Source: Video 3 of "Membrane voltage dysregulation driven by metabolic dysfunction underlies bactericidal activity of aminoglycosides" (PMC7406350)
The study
The authors use live fluorescence imaging of single E. coli cells, together with colony counts and biochemistry, to ask what part membrane voltage plays in how aminoglycosides, antibiotics that target the ribosome, act on the cells.

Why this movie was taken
It follows the same cells through a change of medium under continuous flow. The E. coli express GCaMP6f (calcium sensor, brighter when calcium rises) fused to mScarlet (red control). The single grey-scale panel is probably the GCaMP6f channel, but the frames do not say so. Cells lie under an agarose pad. Per the caption: glucose minimal medium (PMM) alone 0-5 h, PMM + 10 µg/mL kanamycin 5-9 h, then PMM without drug. Images were taken once per minute; the file appears to hold only some of them. The printed clock is HH:MM, from 00:00 to 28:17 (the caption gives both 29 h and 35 h as the end). Uneven illumination, drift and background were corrected. No scale bar.

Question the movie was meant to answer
How do calcium signal and growth of individual cells behave before, during and after a temporary kanamycin exposure, and is there any relation between the two?

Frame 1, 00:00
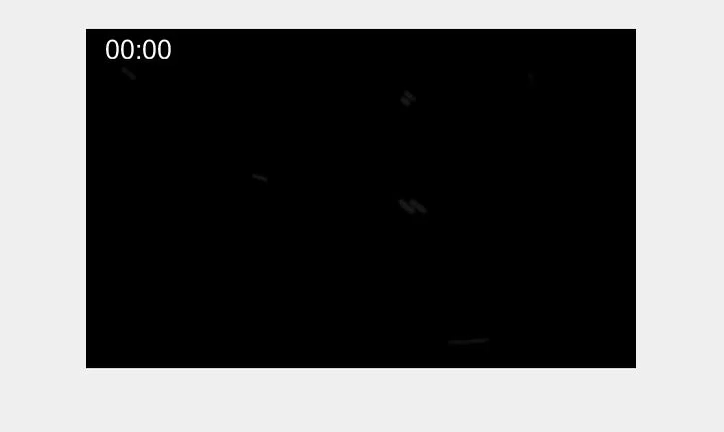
These *E. coli* cells are at drug-free baseline in glucose minimal medium, with a weak, fairly even GCaMP6f signal (if this is that channel), consistent with low cytosolic free calcium. In other work, resting *E. coli* keeps free calcium near 0.1 µM, far below typical outside levels, by exporting what leaks in. Respiration and the ATP synthase set a proton motive force across the inner membrane, whose voltage component, negative inside, pulls calcium and other cations inward. GCaMP6f, a calmodulin-based sensor, brightens when it binds calcium, so changes in voltage or transport can appear as calcium transients. Signal also depends on sensor amount and pH, and one panel cannot separate these.

Kanamycin, due at 5 h, is a cation whose uptake depends on energized membranes; it binds the 30S ribosomal subunit and causes mistranslation. The experiment asks whether each cell's calcium behaviour relates to its growth during exposure and after washout.

The few founders are sparse, with room to form microcolonies. Two pairs lie side by side, probably recently divided sisters. One cell is about two to three times longer than the others, either a filament or an unseparated chain. Growth and transients cannot be judged from one frame.

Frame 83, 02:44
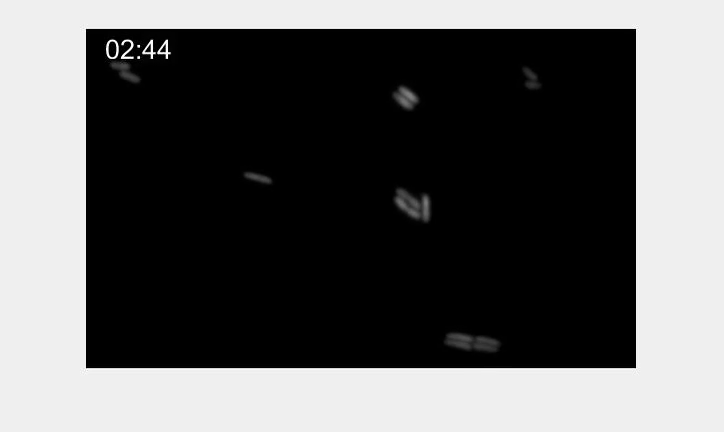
The cells are growing and dividing steadily in drug-free glucose medium, so uptake, biosynthesis and division are working before kanamycin arrives. The lone cell has nearly doubled in length without dividing, and the upper pair has lengthened side by side. Elsewhere single cells have become two, and one sister of the central pair has divided, with one daughter swinging out at an angle, probably as growth pushes neighbours apart under the pad. The long cell split near its middle by about 1 h; its halves slid past each other and now form four cells, so it was probably a late-dividing cell or unseparated chain rather than a blocked filament.

Signal climbs gradually in every cell despite dilution by growth. That slow, shared rise probably reflects sensor synthesis and maturation outpacing dilution, though rising resting calcium or pH cannot be excluded without mScarlet. No cell shows an isolated flash, but these sparse samples could miss brief transients.

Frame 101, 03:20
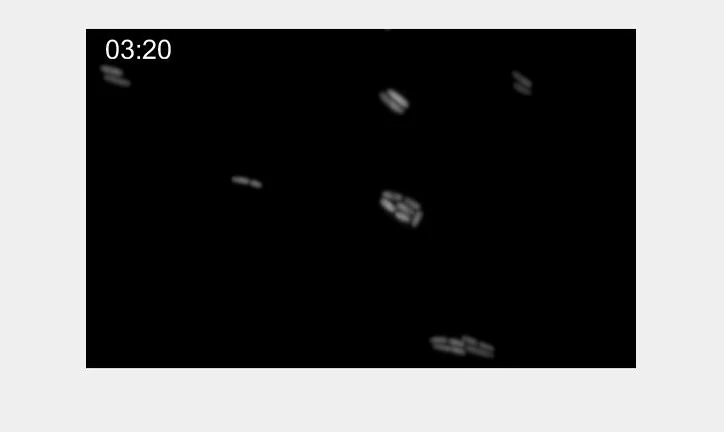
A wave of division passes through the drug-free cells, so chromosome segregation and septation are keeping up with growth before kanamycin. The lone cell, which had been elongating undivided, now has a deep constriction, slightly off-centre, or has just split. The central microcolony goes from three long cells to about six short ones, packed into a compact patch as new neighbours push each other around. The lowest group also shows new constrictions along its rows, while the top pair only lengthens. Sisters are thus at different cell-cycle stages, as expected without synchronization.

All cells vanish together from about 02:48 to 03:16, then return larger and at similar or slightly higher signal, with the whole field displaced. This is almost certainly an illumination or acquisition gap, not calcium loss, and it hides any transients and the exact division times.

Signal differs modestly between cells, including the two top sisters, probably through sensor amount or resting calcium. No isolated flash is seen.

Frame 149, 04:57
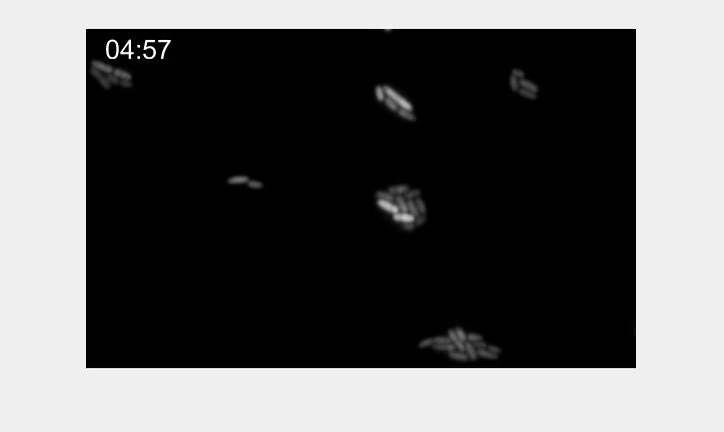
Still minutes before kanamycin is due, the population keeps growing, but individual cells now diverge in signal and division. The central microcolony roughly doubles to about a dozen cells, and the lowest group becomes a crowded patch as growing rods push one another out of line. The lone cell's division is now clear: its two daughters are offset but have lengthened only slightly in over an hour and a half, so growth is uneven even without drug.

Two touching cells at the edge of the central microcolony brighten gradually while their neighbours divide and stay dim or fade. Neither visibly divides, and one long cell in the top group does likewise. This slow rise is not a brief transient. It could be sustained calcium elevation, or sensor accumulating because slow growth dilutes it less; without mScarlet, these cannot be separated. The cells make a useful baseline: brightness and delayed division can coincide before kanamycin, so later bright cells need not all reflect the drug.

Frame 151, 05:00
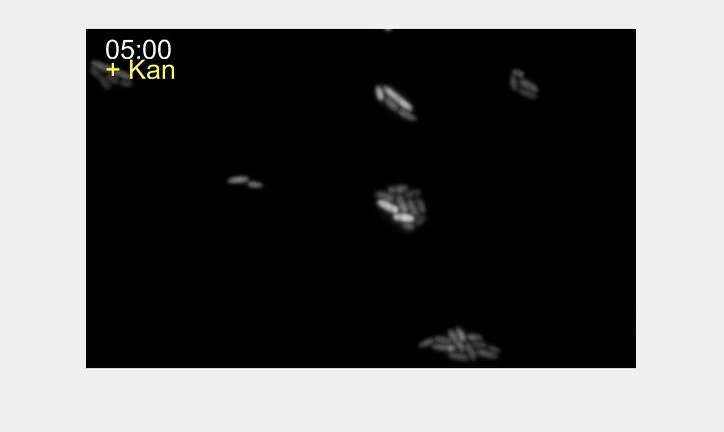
Kanamycin is now entering the flow, but the cells show no clear response, so this frame is the starting point for judging the drug. Across these three minutes cell lengths and arrangement are essentially unchanged, as expected for colonies that have been taking about two hours to double in area. The two bright cells in the central microcolony and the long bright cell in the top group keep their signal, so these differences between cells predate the drug. Two cells of the group now partly behind the label look dimmer, but the overlay makes that hard to trust as a calcium change.

A delay is expected: the drug must first reach the cells through the agarose. In other work, aminoglycosides then displace the divalent cations that bridge outer-membrane lipopolysaccharide, cross the energized inner membrane and bind ribosomes. Any effect on growth or calcium should therefore build up over later frames.

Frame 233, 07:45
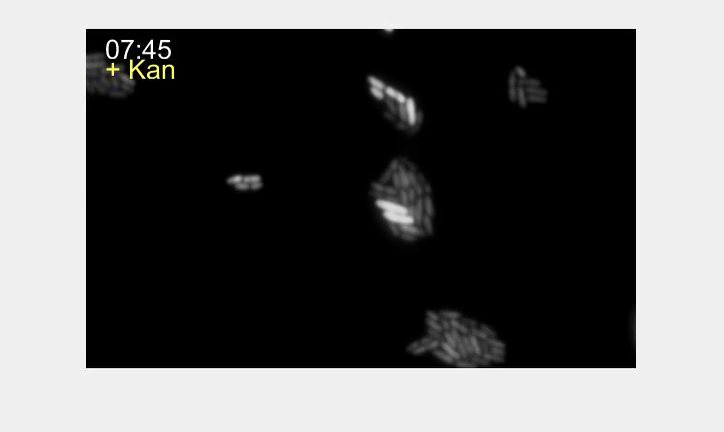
Nearly three hours after the switch to kanamycin, the population is still growing and dividing, so enough protein synthesis continues to build cells. The central and lowest microcolonies roughly double in area, perhaps slightly slower than before the drug, and most of their cells stay dim. Drug may still be reaching the cells or accumulating in them, with mistranslation not yet severe.

The existing signal differences widen. The two bright central cells lengthen by about half, slide alongside each other and brighten without dividing, so they are slow-dividing but not arrested. The long bright cell in the top group does divide, by about 05:53; one daughter divides again while the other elongates and swings round. The lone pair brightens and becomes four. High signal therefore does not mean blocked division, which weakens the link suggested earlier.

This gradual brightening began before kanamycin and fits sensor build-up or sustained calcium. No sampled cell shows a flash-like transient, though brief ones could be missed.

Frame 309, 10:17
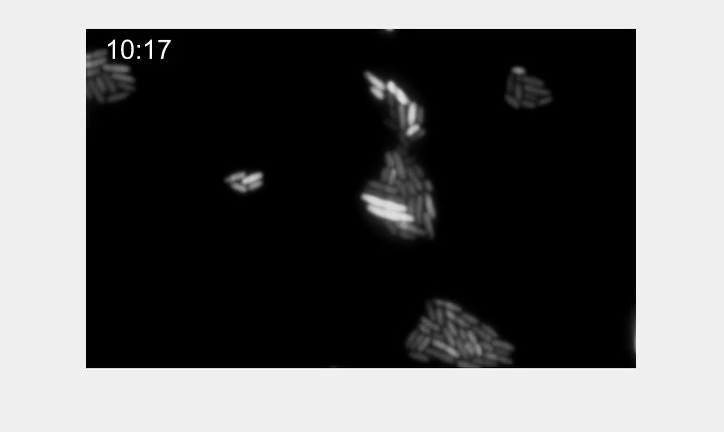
The drug response now appears: cells throughout every visible group begin to flicker, and their growth stops over the same period. From about 08:00, three hours after the switch to kanamycin, individual cells in the top, lone, central, lowest and right-hand groups brighten and dim independently, often reversing between images four minutes apart. Sensor build-up cannot do this, so calcium transients are likely, perhaps from unstable membrane voltage, though pH could contribute. In related work with this sensor, kanamycin transients started later at lower doses; at 100 µg/mL most cells showed them within two hours [PMC8148219].

The large microcolonies enlarge by about a third, mostly before 09:15, and hardly at all by 10:17, so over an hour of washout has not restored growth. Bound or retained drug probably still impairs translation. The lone four also lengthen by about a third without dividing, then nearly stop.

Division is not blocked everywhere: a bright cell in the top group constricts by about 08:12 and its daughters separate near 09:01. The two bright central cells keep elongating without dividing. Their signal stays steady, though it is near saturation and could hide fluctuations.

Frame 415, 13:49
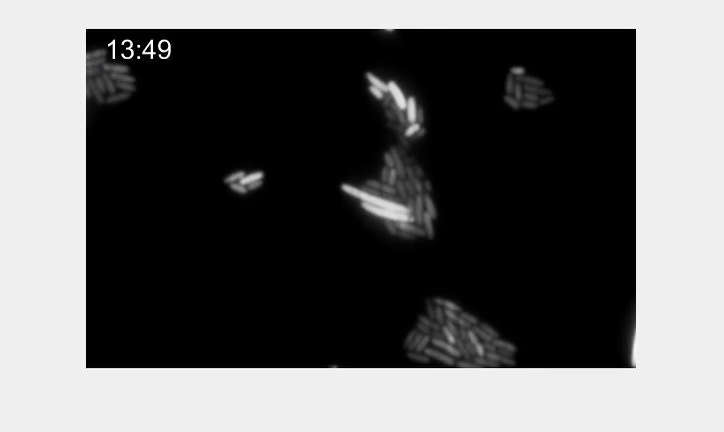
Growth has nearly stopped in most cells, and almost five hours of washout has not restored it. The large dim microcolonies gain only a few percent in area, and the lone four and the right-hand group keep almost the same lengths and positions, with no clear new division. The exception is the upper bright central cell, which lengthens by about half without dividing, pushing past the colony edge, while its bright neighbour barely changes. This cell has not restarted: it has elongated at a similar slow pace since before kanamycin, doubling in length roughly every six to seven hours, so its translation apparently never failed.

Arrested cells are not electrically or chemically inert. Fluctuation is at its strongest in the lone four, where each of the two upper cells swings nearly twofold within minutes, largely independently of the other. Cells in the top, right-hand, central and lowest groups also flicker singly. Such rapid reversals suggest calcium entry followed by export, so these cells probably keep gradients and working pumps. Here transients accompany arrest, while the growing cell stays steadily bright, though near-saturated signal could hide its fluctuations.

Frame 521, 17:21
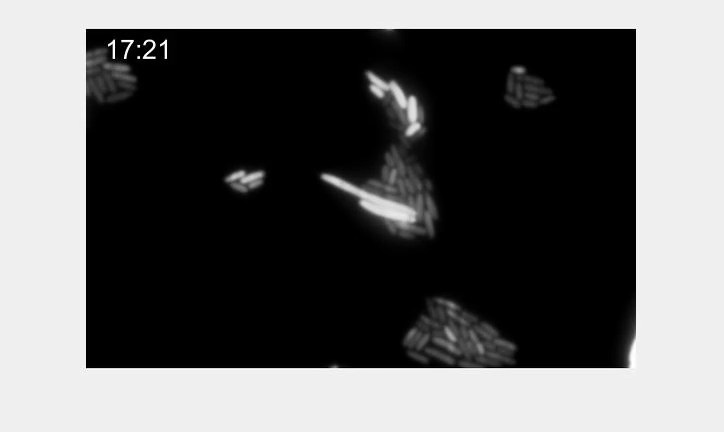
The population stays growth-arrested more than eight hours after washout, and its calcium-like flicker is now dying down, while one filament keeps extending. That upper bright central cell lengthens by roughly another 40%, its free end pushing further beyond the colony, with no visible division; its bright neighbour lengthens only slightly and other cells hardly at all. Enough translation and wall synthesis must continue in this cell to extend it, while division lags. Because it was already dividing slowly before kanamycin, the drug may not be the sole cause.

Flicker weakens in nearly every arrested group after about 14-16 h, and some cells change instead in slower steps. In the lone four, the right upper cell is still bright near 14:57, dim by 15:37 and bright again by 16:45. A central cell fades near 15:00, then brightens abruptly near 16:20 and stays bright. The free part of the filament, no brighter than some flickering cells, remains steady. One possibility for the earlier transients is that stalled translation spares ATP, which the ATP synthase, running in reverse, uses to pump protons out and raise voltage, but nothing here measures voltage. Fading flicker could mean restored balance or running down of gradients.

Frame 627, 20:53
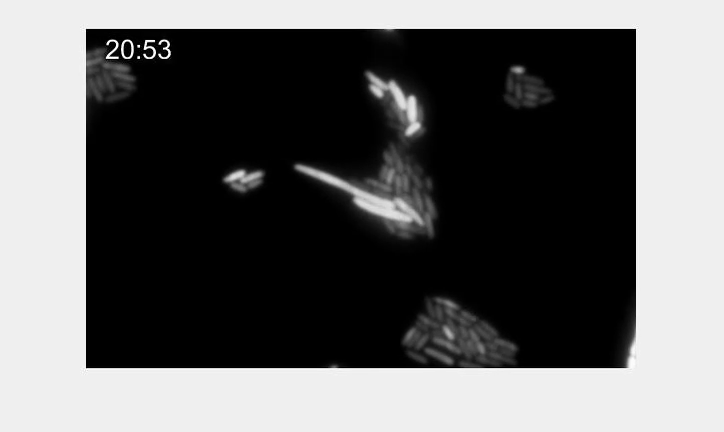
The filament now divides, making it the clearest case of a lineage that came through kanamycin: its elongation never visibly stopped, and septation has finally returned. It lengthens by a little over a third as its free end advances, fastest before about 20:17. A break about a quarter of the way from its colony end appears near 17:57 and is a clear gap by about 18:10; the short segment beyond it swings out at an angle between about 20:29 and 20:53, confirming separate cells. Translation, wall synthesis and the division machinery are therefore working in this lineage. Its signal falls slightly as it grows, which fits dilution of sensor or lower resting calcium.

Its bright neighbour is displaced without clearly lengthening, and other cells remain arrested. Their rapid flicker has mostly subsided toward the pre-drug level. In the lone four, the left upper cell now changes in steps, brightening from about 18:20 to 18:40, dropping back, then rising near 20:05 and staying high. This looks less like repeated entry and export than a lasting shift in calcium or pH. The growing lineage showed no clear flicker, a correlation rather than proof of cause.

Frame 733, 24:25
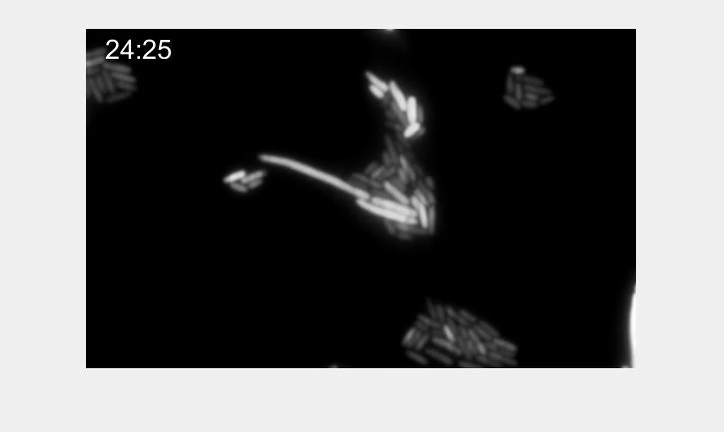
The surviving lineage is now dividing repeatedly, so it has regained division rather than merely continuing to elongate. Its short daughter at the colony end lengthens by 22:01 and has become two separate rods by about 23:37. The parent filament also splits at the colony edge, clearly by the same time, leaving a long outer cell and a shorter inner one beside the bright neighbour, which barely lengthens. The outer tip stays in place until about 22:01, then advances steadily and bends, probably from resistance under the pad.

The lineage's signal keeps falling as its cells multiply, which supports sensor dilution, lower calcium or both. No flash appears in it. In the non-growing lone four, the right upper cell dims gradually while the left upper cell stays bright, so touching arrested cells settle at different levels. Dim cells shift, partly pushed by the dividing lineage, without clear division.

A very bright object extends along the right edge, perhaps a second growing lineage, but most of it is out of view.

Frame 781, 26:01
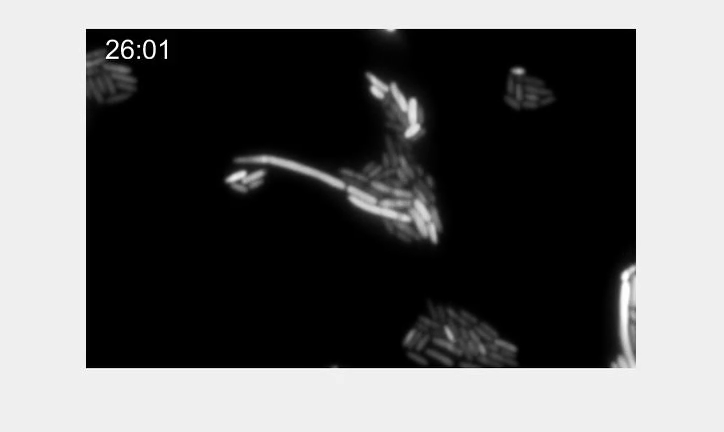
Survival now looks like sustained proliferation. The outer filament of the central lineage keeps extending past the lone four, and a clear gap separates its inner end from the rods at the colony edge by 26:01. At the opposite side, the inner cell beside the bright neighbour and the other short descendants elongate and divide again, clearly by 25:45, and some of the daughters push past the colony margin. Division of a filament into shorter cells suggests that septation is catching up with elongation.

The filament's leading end is dimmer and narrower than the part behind it, with a bright spot between them. No dark gap marks a septum there, and the spot stays in nearly the same place as the cell slides through it, so the tip is probably tilted or out of focus rather than a separate cell.

A second growing lineage is now confirmed at the right edge, where a bright filament advances into view, with a junction near its end and dimmer cells beside it. Bright signal therefore does not itself mark arrest. The lone four and the lowest microcolony do not visibly grow, although drug-free medium has also been available to them for about 17 hours, so the outcome differs from cell to cell.

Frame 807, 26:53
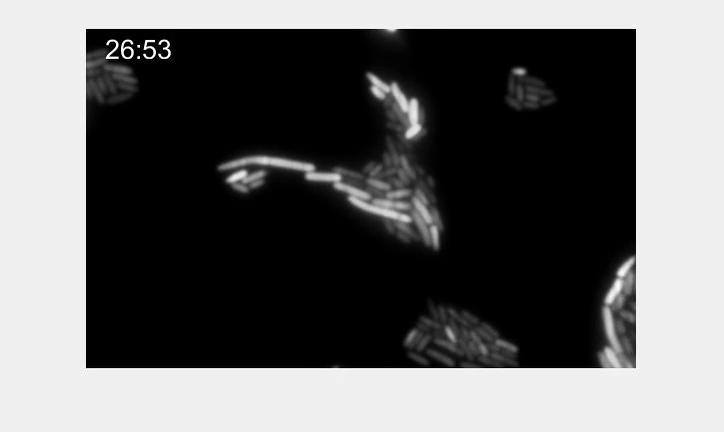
The surviving lineages are now moving from filamentation towards division, as septation cuts the long cells of both into shorter ones. The central outer filament is divided by about 26:25, roughly a third of the way from its colony end. By 26:45 the new inner cell has slipped out of line with its partner, probably because both elongate against the colony and pad. The leading tip continues past the lone four, while the descendants at the opposite margin also push outward slightly.

The right-edge filament develops a constriction by 26:09 and becomes a bent chain of cells, bowed outward as more cells appear behind it. The group there is probably expanding as a proliferating microcolony.

The filament's leading end, dim and narrow earlier, now looks more like the part behind it and is still continuous with it, which fits a change of tilt or focus. Some dividing cells dim modestly, consistent with sensor dilution or lower calcium. The lone four and lowest microcolony stay arrested, without a clear transient.

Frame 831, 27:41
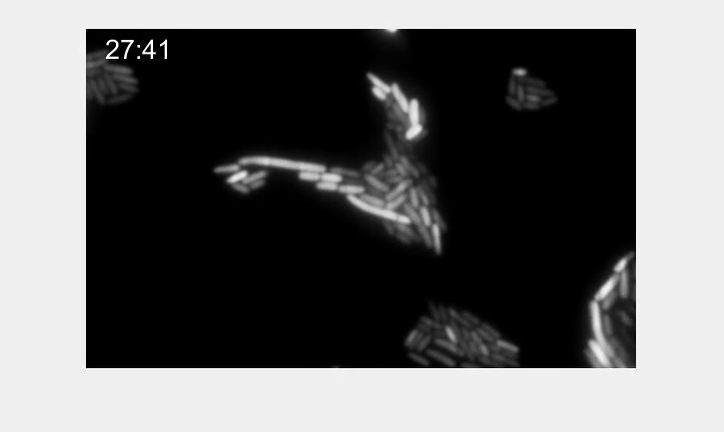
Both surviving lineages keep elongating and dividing, and their daughters slide past one another. In the central lineage, a gap opens near the filament's leading end by about 27:09, and the short tip cell slips out of line by 27:33. Filament and tip cell together lengthen by about a sixth, but the leading end barely advances, so the filament's inner end slips back alongside the colony. Two shorter rods there become four by about 27:17, packing into staggered rows, and a cell at the opposite margin also splits by 27:25. Elongation is probably still slower than before kanamycin, when colonies doubled in area in about two hours, perhaps because damaged ribosomes or proteins are still being replaced or diluted, or because this lineage was slow from the start.

At the right edge, the outer chain is pushed further outward as dimmer cells fill in behind it, supporting growth of a whole microcolony.

The bright cell beside the filament lineage, the lone four and the lowest microcolony hardly lengthen. No clear transient appears, so signal level again does not predict which cells grow.

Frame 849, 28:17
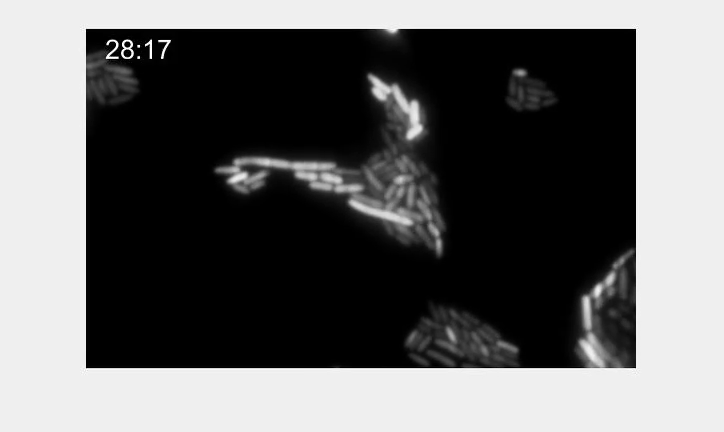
By the end of the movie, both surviving lineages are still growing and dividing, so septation keeps cutting the filaments towards normal-length rods. The central filament lengthens by about a seventh, and a gap near its middle from about 28:05, with the inner piece tilting out of line, shows that it has divided or nearly so. At the opposite margin, the cell at the tip divides by about 28:01. In the right-edge chain, one long cell constricts and has become two short ones by 28:17, while growth behind bows the chain outward. Several of these dividing cells dim, which again fits sensor dilution or lower calcium.

Inside the central colony, one rod, probably a descendant of the surviving cell, divides near 28:01, and one daughter brightens over about 25 minutes, from rising calcium or from overlap with another cell. The lone four and the lowest microcolony remain arrested about 19 hours after washout, although this does not show that they are dead. Overall, rapid fluctuation spread through the groups three hours into kanamycin, accompanied growth arrest and later faded. The lineage followed in full never flickered clearly or stopped elongating. Steady brightness alone predicted neither outcome, and the link remains correlative.

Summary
*E. coli* uses its proton motive force to power transport and growth; negative-inside voltage favours entry of calcium and kanamycin, while exporters keep free calcium low. In drug-free medium (00:00-05:00), founders became microcolonies that doubled in area about every two hours with little fluctuation, but a few cells were already brighter and slower to divide. Kanamycin, which makes ribosomes mistranslate, did not stop growth at once. Colonies roughly doubled again by 07:45; then, from about 08:00, cells in every group began to flicker, and growth slowed over the same period and almost stopped by 10:17. This delay fits gradual drug uptake and damage. Flicker in arrested cells was strongest between about 08:30 and 14:00 and had largely faded by 18:00-20:00, suggesting calcium entry and export that later settled. One steadily bright central cell never stopped: it elongated slowly throughout, became a filament, divided by about 18:10 and was producing short rods by 28:17. A second lineage proliferated at the right edge. The other colonies stayed arrested about 19 h after washout, so survival was rare and differed from cell to cell.

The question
The movie answers this partly. Growth is clear: active by 05:00, nearly stopped in most cells by 10:17, and continuing or renewed in two lineages by 26:01 and 28:17. Signal fluctuations were not evident before kanamycin, appeared about three hours into exposure, outlasted washout by hours and then subsided (compare 13:49 with 26:01). The filament lineage showed no clear fluctuations, which suggests an inverse relation between transients and regrowth; related work also found that absence of transients tracks viability [PMC8148219]. Absence of flicker was not enough, because the bright neighbour and some bright top-group cells were steady yet arrested, though their near-saturated signal could hide changes. Steady brightness predicted neither outcome. Sparse sampling, few surviving lineages and no mScarlet ratio leave this correlative.

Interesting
1. The surviving central cell was already bright and slow before kanamycin, and kept doubling its length only every six to seven hours before, during and after the drug. It may thus have tolerated the drug rather than recovered from it. Low ribosome content is one possible reason: *E. coli* energy-metabolism mutants tolerate aminoglycosides without reduced uptake, alongside lower ribosomal protein levels [PMC11296704]. Confidence is low, because its similar neighbour stopped. Test: track many lineages with mScarlet ratios and labelled aminoglycoside, asking whether pre-drug growth predicts survival.

2. Survival passed through a long filament before septation returned near 18 h. Division may need proteins or envelope repair that return later than elongation, or an SOS-type division block may have to lift, but division was already delayed before the drug. The filamentation is clear, the cause a guess. Test: follow FtsZ rings and an SOS reporter, and compare *sulA* mutants.

3. Touching sisters in the lone four fluctuated almost independently, often reversing within four minutes, so transients probably arise within each cell rather than from shared medium. Confidence is moderate, because pH could mislead. Test: image GCaMP6f/mScarlet every few seconds with separate voltage and pH sensors, and perturb the ATP synthase.

